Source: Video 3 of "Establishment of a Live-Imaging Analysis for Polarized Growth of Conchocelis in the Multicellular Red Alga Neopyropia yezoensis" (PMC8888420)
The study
The authors set up live spinning-disc confocal imaging of conchocelis, the filamentous stage of a marine red alga (strain U-51), whose apical cells grow at their tips. They use it to follow tip growth, chloroplasts and cell division, and test drugs that act on the cytoskeleton.

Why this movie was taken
It is part of the drug tests. It shows the apical parts of three conchocelis cells, stacked: top, control (0.1% DMSO); middle, 1 µM oryzalin, which depolymerises microtubules; bottom, 25 µM latrunculin B, which inhibits actin polymerisation. The panels are not labelled in the frames; this order is taken from the matching figure legend. Cells were kept in the drugs for 4 days. Grey is bright field; red is chloroplast autofluorescence (no added dye). Images are projections of 8 planes 1 µm apart, taken every 1 min; the printed clock runs from 0 to 20 min. No scale bar is visible in the frames.

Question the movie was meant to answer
How do chloroplast shape and position behave over time in the apical part of the cell, with and without each drug?

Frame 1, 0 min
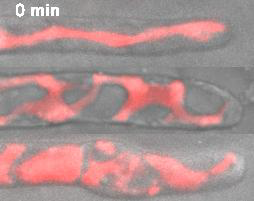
Each filament tip is an apical cell that extends by tip growth: in tip-growing cells generally, new membrane and wall are added at the dome, while turgor drives expansion. Organelles must keep pace with the advancing apex, and the cytoskeleton is a natural candidate for positioning them. The movie asks whether microtubules or actin shape and place the chloroplast, which is visible through its own pigment fluorescence.

After four days of treatment, the three cells already differ. In the control, the chloroplast forms a slender, gently wavy ribbon along the cell, ending in a broader lobe just behind the tip. In the oryzalin-treated cell, it is a branched network of wall-hugging arms and cross-bridges, bending around clear compartments that are probably vacuoles; one thin arm approaches the apex. In the latrunculin B-treated cell, the apical compartment bulges at its base, where the chloroplast is lobed and partly broken into pieces, though a narrow extension still reaches toward the tip. Behind it, a short compartment between cross-walls is nearly filled by chloroplast.

Because planes are projected, some lobes may only appear joined. These are single cells at one moment, so differences in form could reflect cell-to-cell variation, and movement is still unknown.

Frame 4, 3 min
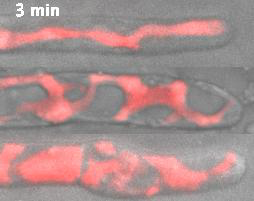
The control cell is actively reshaping its chloroplast within minutes. Midway along the ribbon, a gentle bend sharpens step by step into a kink with a short spur pointing toward the side wall, while the lobe behind the apex slims, swells again, then settles as a straighter bar. The cell outline hardly changes, so growth is not simply stretching the organelle; local forces are probably deforming it, either cytoskeletal pulling or pushing by cytoplasm and vacuoles.

With oryzalin, the chloroplast keeps its overall branched framework around the clear compartments, but its arms still shift: the thin apical arm reaches slightly farther toward the tip and a rear arm draws back or leaves the imaged planes. Some remodelling therefore persists after microtubule-drug treatment.

The latrunculin B-treated cell is the quietest, with its lobes and pieces nearly in place and only slight edge changes. That fits actin-dependent movement, but one cell over three minutes cannot exclude general ill health after four days in the drug.

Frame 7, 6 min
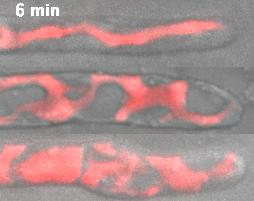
The control cell now undoes the kink it made earlier, so its chloroplast deformation is reversible within minutes. The spur holds through 4 min, then shifts slightly tipward and shrinks at 5 min, and by 6 min the ribbon runs through that stretch as a smooth bend. The blunt apical lobe meanwhile tapers to a point, and the bend farther back arches more steeply. A local pull being released, followed by elastic recoil, would explain this, as would shifting cytoplasm or rotation of a flat ribbon; the frames cannot separate these.

With oryzalin, the main branches stay anchored around the large clear compartments, while thinner parts change: the small compartment between the rear arms flattens, and the lower rear arm becomes more visible again.

The latrunculin B-treated cell is not frozen: the piece beside the cross-wall slowly flattens from a lump into a wedge, and the front lobe changes outline. Slow remodelling thus persists, through residual actin, microtubules or passive forces.

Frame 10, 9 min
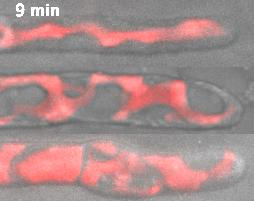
The control cell moves its chloroplast bending to a new place instead of pausing. The rear bend, which was already steepening while the tipward kink relaxed, becomes an abrupt step with a sharp corner facing the side wall at 7 min, eases at 8 min and is steep again by 9 min. The apical lobe first stretches toward the tip at 7 min, then pulls back slightly and gathers into a broad, blurred mass joined to the ribbon by a paler neck. Stroma and thylakoids could be redistributing, but a flat lobe turning or leaving focus would also broaden and pale it. The dome creeps forward by only a few hundredths of a cell width while the lobe retreats, so growth is not what reshapes it.

With oryzalin, the chloroplast keeps its anchored framework. The rear arm's shoulder squares up along the wall and the small compartment beside it narrows to a lens, so movement does not seem to need intact microtubules, assuming the drug worked fully.

In latrunculin B, the apical piece gradually broadens and pales along its lower edge, while the thin bridge behind it and most lobes hold. Remodelling is slowed, not abolished; residual actin remains possible.

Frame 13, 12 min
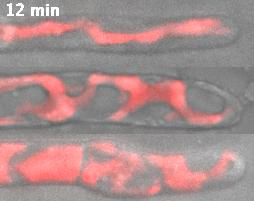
The control cell now bends its chloroplast most steeply, so the second deformation is still building rather than relaxing. The corner facing the side wall loses its point from 10 min, but the ribbon drops from a raised crest into a long, flat trough, and at 11 min the bend spans about half the cell's width. It is nearly as deep at 12 min. The crest has become a thin, pale link, either stretched or seen edge-on, which suggests that the ribbon is pulled or pushed in opposite directions at neighbouring points. The apical mass slims and shows a faint prong toward the tip.

With oryzalin, the chloroplast keeps its fine cross-bridge between two rear arms, but that bridge changes appearance: it narrows to a distinct thread at 11 min and is a broader, paler band at 12 min. A thin sheet tilting in the projection would do this without any break. The thick branches hold, so remodelling is concentrated in slender parts.

In latrunculin B, the chloroplast's apical piece slims into a hook around a small dark spot, and the front lobe's shoulder steepens beside a rounded clear space, perhaps a vacuole. These changes are slow and could be passive.

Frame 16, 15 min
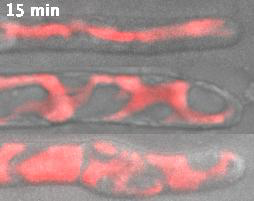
The control cell now lets its steep chloroplast bend relax. The crest and the step beside it hold at 13 min, then flatten: by 15 min the step is a gentle slope and the bend's depth has fallen by roughly a third from its 11 min peak. The pale link at the crest begins to regain signal as it comes down, while the end of the rear segment dips inward. The apical lobe keeps its faint forward prong. Tension released along the ribbon or a shift in the surrounding cytoplasm could do this; the signal returning within minutes favours a ribbon turning over one that lost and rebuilt thylakoids.

With oryzalin, the slender arms still move. The middle arm along the wall lengthens rearward and thins, and the lower rear arm merges with a wall-side strip into one sloping strand by 14 min. The fine cross-bridge persists as a pale band lying closer to the arm below it.

In latrunculin B, the front lobe's shoulder keeps edging tipward, and the clear space ahead of it becomes smaller as it rounds up. A vacuole that was swelling and pushing the lobe back would do the opposite, so slow spreading of the lobe is the better reading. Residual actin is not excluded.

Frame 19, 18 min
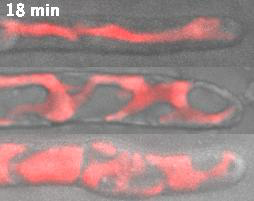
The control cell reaches its straightest chloroplast yet at about 17 min, then begins a third, smaller deformation. The trough shifts tipward from 16 min, and a rounded hump stands behind it by 18 min, bulging toward one side wall; its depth is only about half that of the 11 min bend. Force applied at changing places could do this, perhaps through actin-linked transport or moving cytoplasm. The apical lobe flares while its lower prong stays extended toward the tip, and the neck behind it grows paler. The lobe's own pallor is not good evidence for lost chloroplast material, because the bright-field background darkens from 14 to 17 min; it is mainly spreading or turning.

With oryzalin, the chloroplast's thick framework holds while its apical arm changes from a blunt end to a tapered one curving around the clear compartment toward the apex. The fine rear cross-bridge narrows from a broad, pale band into a distinct thread by 17 to 18 min, again as a thin sheet might when it tilts.

In latrunculin B, the chloroplast changes least: the front lobe continues edging tipward and narrows the clear space. This fits a role for actin in the faster reshaping, without proving it.

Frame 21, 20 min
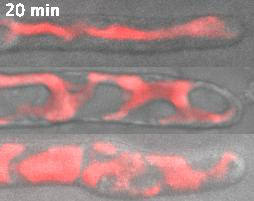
The control cell ends the movie smoothing the small chloroplast hump: it sinks at 19 min and the trough ahead of it fills by 20 min, leaving a nearly straight, spindle-shaped stretch. The hump therefore fades almost in place rather than travelling on. The apical lobe changes from blunt to sloping, perhaps by turning. Over the whole 20 min the dome has crept forward by about four-tenths of a cell width, with the lobe's prong still close behind it.

With oryzalin, the clear compartment beneath the central bridge becomes taller and more domed as the chloroplast arches over it, and the fine rear cross-bridge drops toward the arm below at 19 min, then separates from it again. Probable vacuoles may be shaping the organelle, or yielding to it.

In latrunculin B, the front lobe's upper corner slopes back beside the clear space, reversing part of its slow tipward spread, while the small piece along the lower wall holds.

Across 20 minutes, reshaping continued with microtubules targeted and was slowest with actin targeted. That favours actin in chloroplast movement, but one cell per treatment, with four days of possible indirect effects, cannot prove it.

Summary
The conchocelis apical cell must keep its chloroplast extended toward a tip where, in tip-growing cells generally, new wall and membrane are added. In the control, the chloroplast is a ribbon whose front stays close behind the apex and whose shaft bends reversibly: kinked near the front at 3 min, then bent farther back as that kink relaxes at 6 min, steepest at 11–12, nearly straight by 17, slightly humped at 18 and smooth again by 20. Over 20 min its tip advances by about four-tenths of a cell width, the pace seen in the study's separate 4 h growth movie. The chloroplast front broadly follows, slipping back and catching up. The bending is too quick and reversible to be caused by that growth.

In oryzalin, the chloroplast keeps a branched framework around clear, probably vacuolar compartments, while its slender arms shift and the central bridge arches by 20 min. A fine rear cross-bridge persists throughout, alternating between thread and pale band. In latrunculin B, the lobed, partly fragmented chloroplast changes slowly, mainly as its front lobe edges tipward until 18 min and narrows a clear space. Neither treated tip visibly advances.

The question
The movie answers this partly. It clearly shows three different behaviours: a ribbon that reaches the apex and repeatedly bends (control; 3, 7, 11, 17 and 20 min), a branched network with a stable core and mobile arms (oryzalin; 0, 11, 15 and 20 min), and a lobed, pieced chloroplast that rearranges only slowly (latrunculin B; 0, 12, 18 and 20 min). Over six-minute steps the chloroplast outline shifts most in the control, less in oryzalin and least in latrunculin B. All three retain some chloroplast near the tip. The pattern suggests that actin supports fast reshaping, and that microtubules are not required for all movement. In other work, lower doses of latrunculin B (5–20 µM) shortened new conchocelis branches, an effect that washed out (PMC12299721), and in another red alga actin surrounds the chloroplasts and that labelling weakens in latrunculin B (PMC3660350). The movie itself cannot establish either role: there is one cell per condition, shapes were already different at 0 min, loss of either filament system is not shown, and projection hides rotation.

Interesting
First, the control chloroplast's front follows the tip without being rigidly fixed to it: it falls back at 5–6 and 8–9 min while the dome does not. It may be pulled intermittently toward the apex, or carried by cytoplasm. I am fairly sure of the tip advance, although stage drift is not fully excluded, and unsure of the cause. In the 4 h growth movie the front likewise stays behind the dome throughout. Adding drug during such a recording would test which filaments keep it there.

Second, the oryzalin cell contains large clear compartments that the chloroplast wraps, and one becomes more domed between 12 and 20 min. Vacuoles may move or reshape when microtubules are lost, moulding the plastid. However, the study's cytokinesis movie, for which no drug is mentioned, also shows a chloroplast curving around large clear compartments, so such compartments may be normal here. The shape change is clear; their identity is a guess. A vacuolar dye, three-dimensional imaging and drug washout would help.

Third, the latrunculin B filament has a short, chloroplast-filled compartment behind a swollen apical cell. Division may have continued while elongation slowed, or the filament may have been like this before treatment. Confidence is low; wall staining and imaging throughout the four days could decide.

